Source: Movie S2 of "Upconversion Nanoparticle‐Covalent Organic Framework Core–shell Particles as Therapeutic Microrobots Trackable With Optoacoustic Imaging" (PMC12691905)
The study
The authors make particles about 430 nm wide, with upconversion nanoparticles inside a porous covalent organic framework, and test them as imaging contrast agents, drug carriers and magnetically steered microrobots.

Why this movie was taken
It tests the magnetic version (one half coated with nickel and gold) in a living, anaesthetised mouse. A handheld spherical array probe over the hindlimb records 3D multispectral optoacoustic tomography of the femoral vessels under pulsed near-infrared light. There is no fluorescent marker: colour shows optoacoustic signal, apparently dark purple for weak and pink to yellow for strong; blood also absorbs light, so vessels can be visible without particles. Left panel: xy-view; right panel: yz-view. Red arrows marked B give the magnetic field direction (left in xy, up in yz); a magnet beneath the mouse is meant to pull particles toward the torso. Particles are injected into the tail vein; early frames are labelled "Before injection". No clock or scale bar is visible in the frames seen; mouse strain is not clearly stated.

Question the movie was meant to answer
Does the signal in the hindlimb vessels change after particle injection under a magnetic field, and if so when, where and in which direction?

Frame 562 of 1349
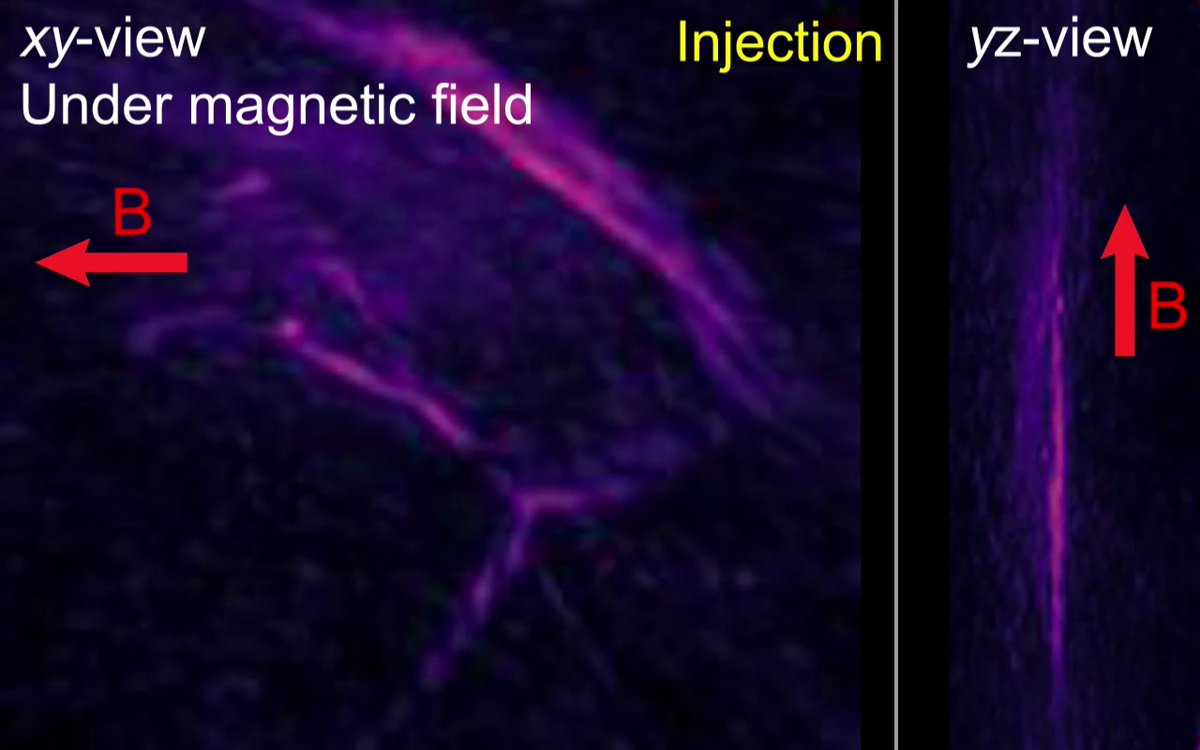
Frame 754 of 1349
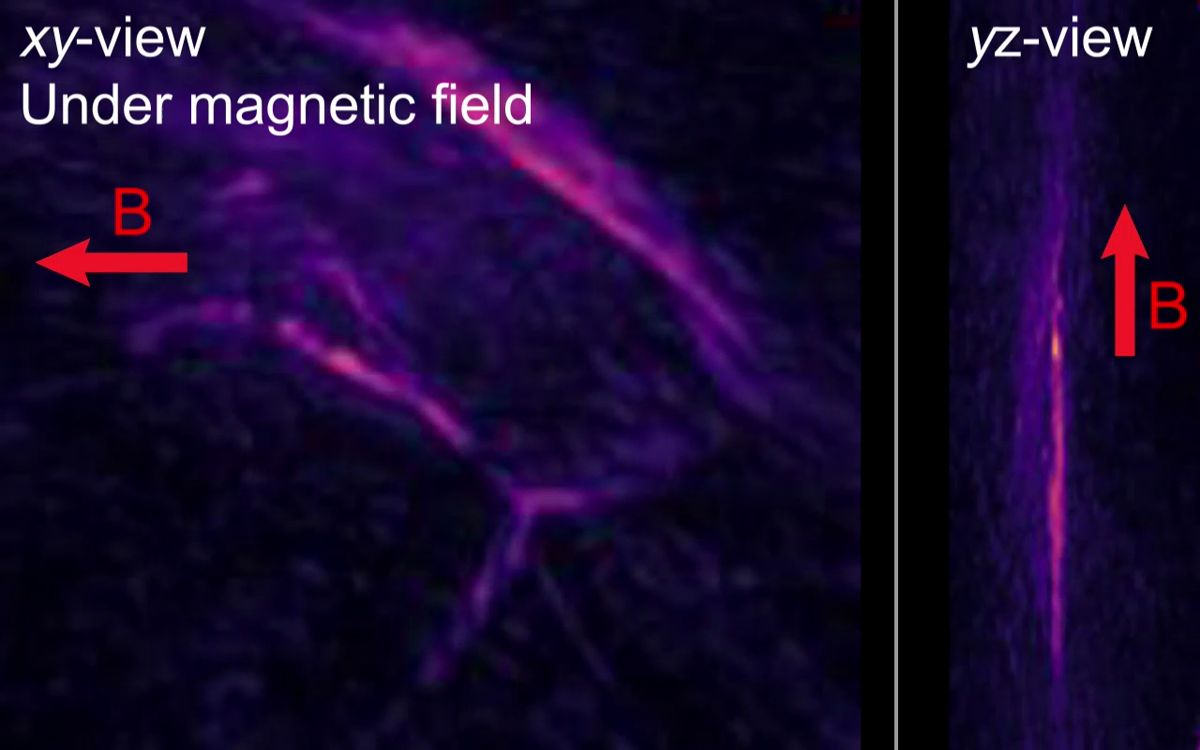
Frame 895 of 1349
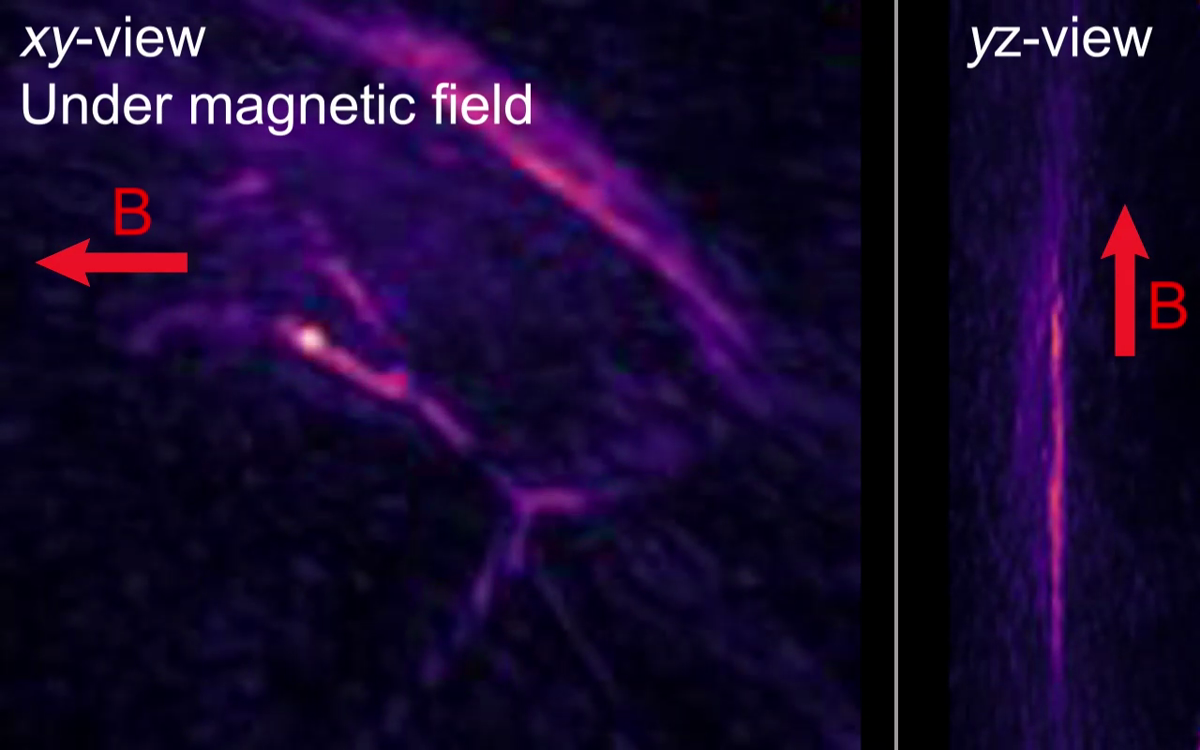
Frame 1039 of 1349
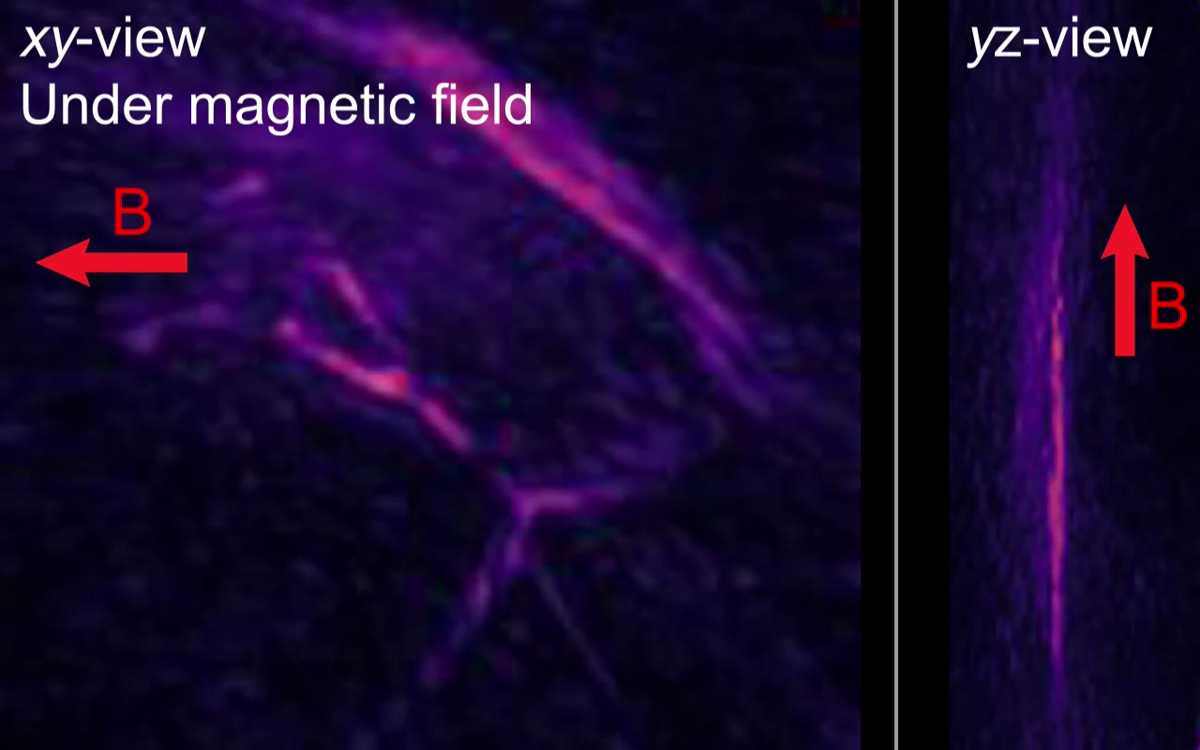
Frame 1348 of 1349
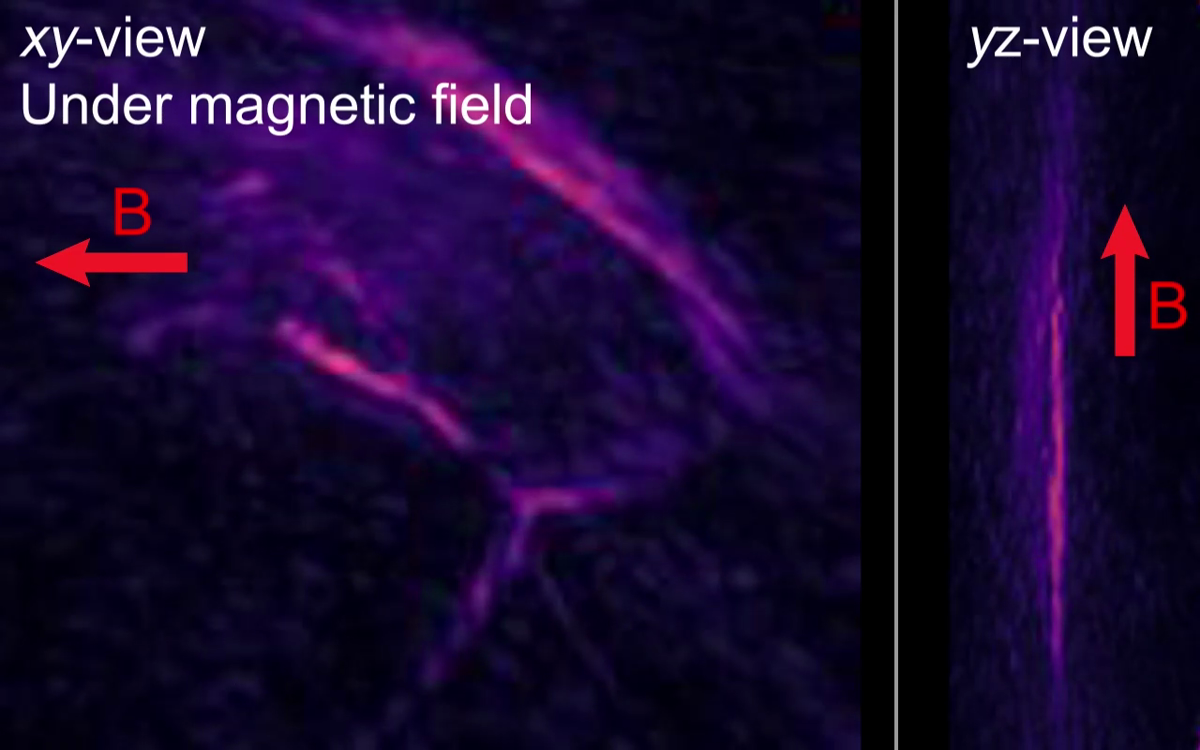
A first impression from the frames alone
Particles appear at a fixed entry point at the junction, while the rest of the blood-filled branch stays quiet. At frames 735, 769, 837, 871, 895, 905 and 1039 the enhanced stretch ends abruptly at the junction, often with a bright blob or hook there. The segment toward the fork looks much as it did before injection. Particles moving torsoward along one continuous branch would first have to cross that segment. A feeder vessel surfacing from depth at the junction would explain the sharp start; this is inference.

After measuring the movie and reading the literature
Particle spots run beside the visible vessel line
In one mouse leg recording, bright particle spots fill only part of what looks like a single vessel, stop sharply near a side junction, and lie slightly to one side of the original blood line, so they may be in an overlapping neighbouring vessel, which this movie alone cannot prove.

Two limits come first. The movie is a flat projection of one mouse's leg, with no scale, oxygenation or no-magnet control, so vessel identity cannot be tested. And the claim that particles enter at a fixed point was tested and not established: a junction spot preceded 9 of 18 bright mid-branch events and 9 of 17 bright dot-end events, near the 40% expected by chance.

What stands is the sharp edge. After injection, fluctuation on the branch rises about three- to eightfold, then returns to its earlier level within about 30 pixels past the junction. Spots above threshold occur in 25-33% of 237 kept frames at the junction, along the branch and farther left. They occur in 0 of 237 in the fork-side segment, fork arm and bright end dot, and in 0 of 113 frames before injection. No fork-side precursor was found for 24 junction, 18 mid-branch and 17 dot-end events. The test can see spots of full or half junction brightness there, but not a quarter.

The usual reading assumes one vessel. In spot frames, however, the bright ridge is shifted up-right from the original blood ridge: in 111 of 112, 61 of 61, 59 of 60, 48 of 50, 10 of 10, 95 of 105 and 98 of 123 frames at seven positions, and in 0 of 36 at each of two fork-side controls. The median shift is 2-7 pixels. A second vessel overlapping the first, and parting from it near the junction, explains both shift and edge. I give that about 60%.

Several measurements count against certainty. The shift is well below the 18-24 pixel profile width, and the blood line shows one main peak. Depth does not separate the lines where they overlap. Spots pressed to one wall of a single vessel remain possible.

A feeder rising from depth is less favoured, since spot depth is flat to the point where spots vanish, but a vertical or dim feeder is not excluded. The side strand is harder to dismiss than I first wrote: its lower part brightens with the junction, although only 1 of 24 junction events had a strand precursor.

Motion up-left is significant from mid-branch onward only. Whether flow or magnet drives it is untested.

Figure 5e shows the limited bright stretch without comment; the passages read do not discuss it. Separating merged vessels by flowing particles is already published. What remains is one modest instance, useful mainly as a caution when reading spot paths in this movie.

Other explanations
(a) Feeder surfacing from depth at the junction, the first reader's idea (about 12%). For: sharp start, 0 of 24 fork-side precursors. Against: spot depth is flat within 1-2 px through the junction rows and no deep trail shows. A near-vertical or dim feeder is not excluded.
(b) Feeding from the side strand (about 12%). For: hook shape; the lower strand starts to rise in the same 30-frame bin as the junction (590-620: +2.3 and +2.5 SD), so my earlier delay argument does not hold for it. Against: strand precursor in 1 of 24 junction events (chance 8%); the upper strand rises only around 680.
(c) Spots cross the fork side but are hidden by low sensitivity or projection (about 8%). For: p99 excess is 118 mid-branch but 58 at the junction; quarter-strength spots would be missed. Against: blood signal about 90 on both sides before injection.
(d) Spots against one wall of a single vessel, for example pulled by the magnet (about 7%). For: one unresolved peak, small one-sided shift; B is drawn up in yz. Against: B is drawn left in xy while the shift is up-right; does not explain the sharp end.
(e) Motion, drift or display artefact (about 1%): fork-side ridge does not move, 0/36 twice.

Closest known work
Nearest: PMC12160020 (opened, passages): motion-contrast and directional optoacoustic imaging of flowing capsules in mice shows vessels indistinguishable in standard images and separates opposite flow. Same principle; brain, testis and tumour rather than leg, non-steered capsules.
PMC12822537 (opened, passages): magnetic particles and localization imaging of the mouse leg with a similar array; nearest preparation. Passages read report sharper vessels, no quiet segment or offset.
PMC6060052 (opened, passages): flowing absorbers reveal limited-view structures; 30 µm spheres, not in animals in the passages read.
PMC10275987 (opened, passages): droplet followed from a deep artery to surface vessels in brain, a precedent for the feeder rival.
Left as new: only this one instance, a 2-7 px offset and a sharp edge in one leg movie.

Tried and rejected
Event-level test that spots enter at the junction: at chance level (9/18, 9/17 against 40%). Branch-before-strand delay as evidence against strand feeding: fails for the lower strand, so withdrawn. Depth separation of two lines within the bright stretch: not found. An apparent yz lead over xy: best match is zero lag with about -24 rows; the row scale could not be fitted reliably. Fork-arm rise as particle arrival: starts before injection. Lag maps gave no upstream pixel. Shared brightness changes were regressed out. SD maps of S1 and S3: no comparable geometry.

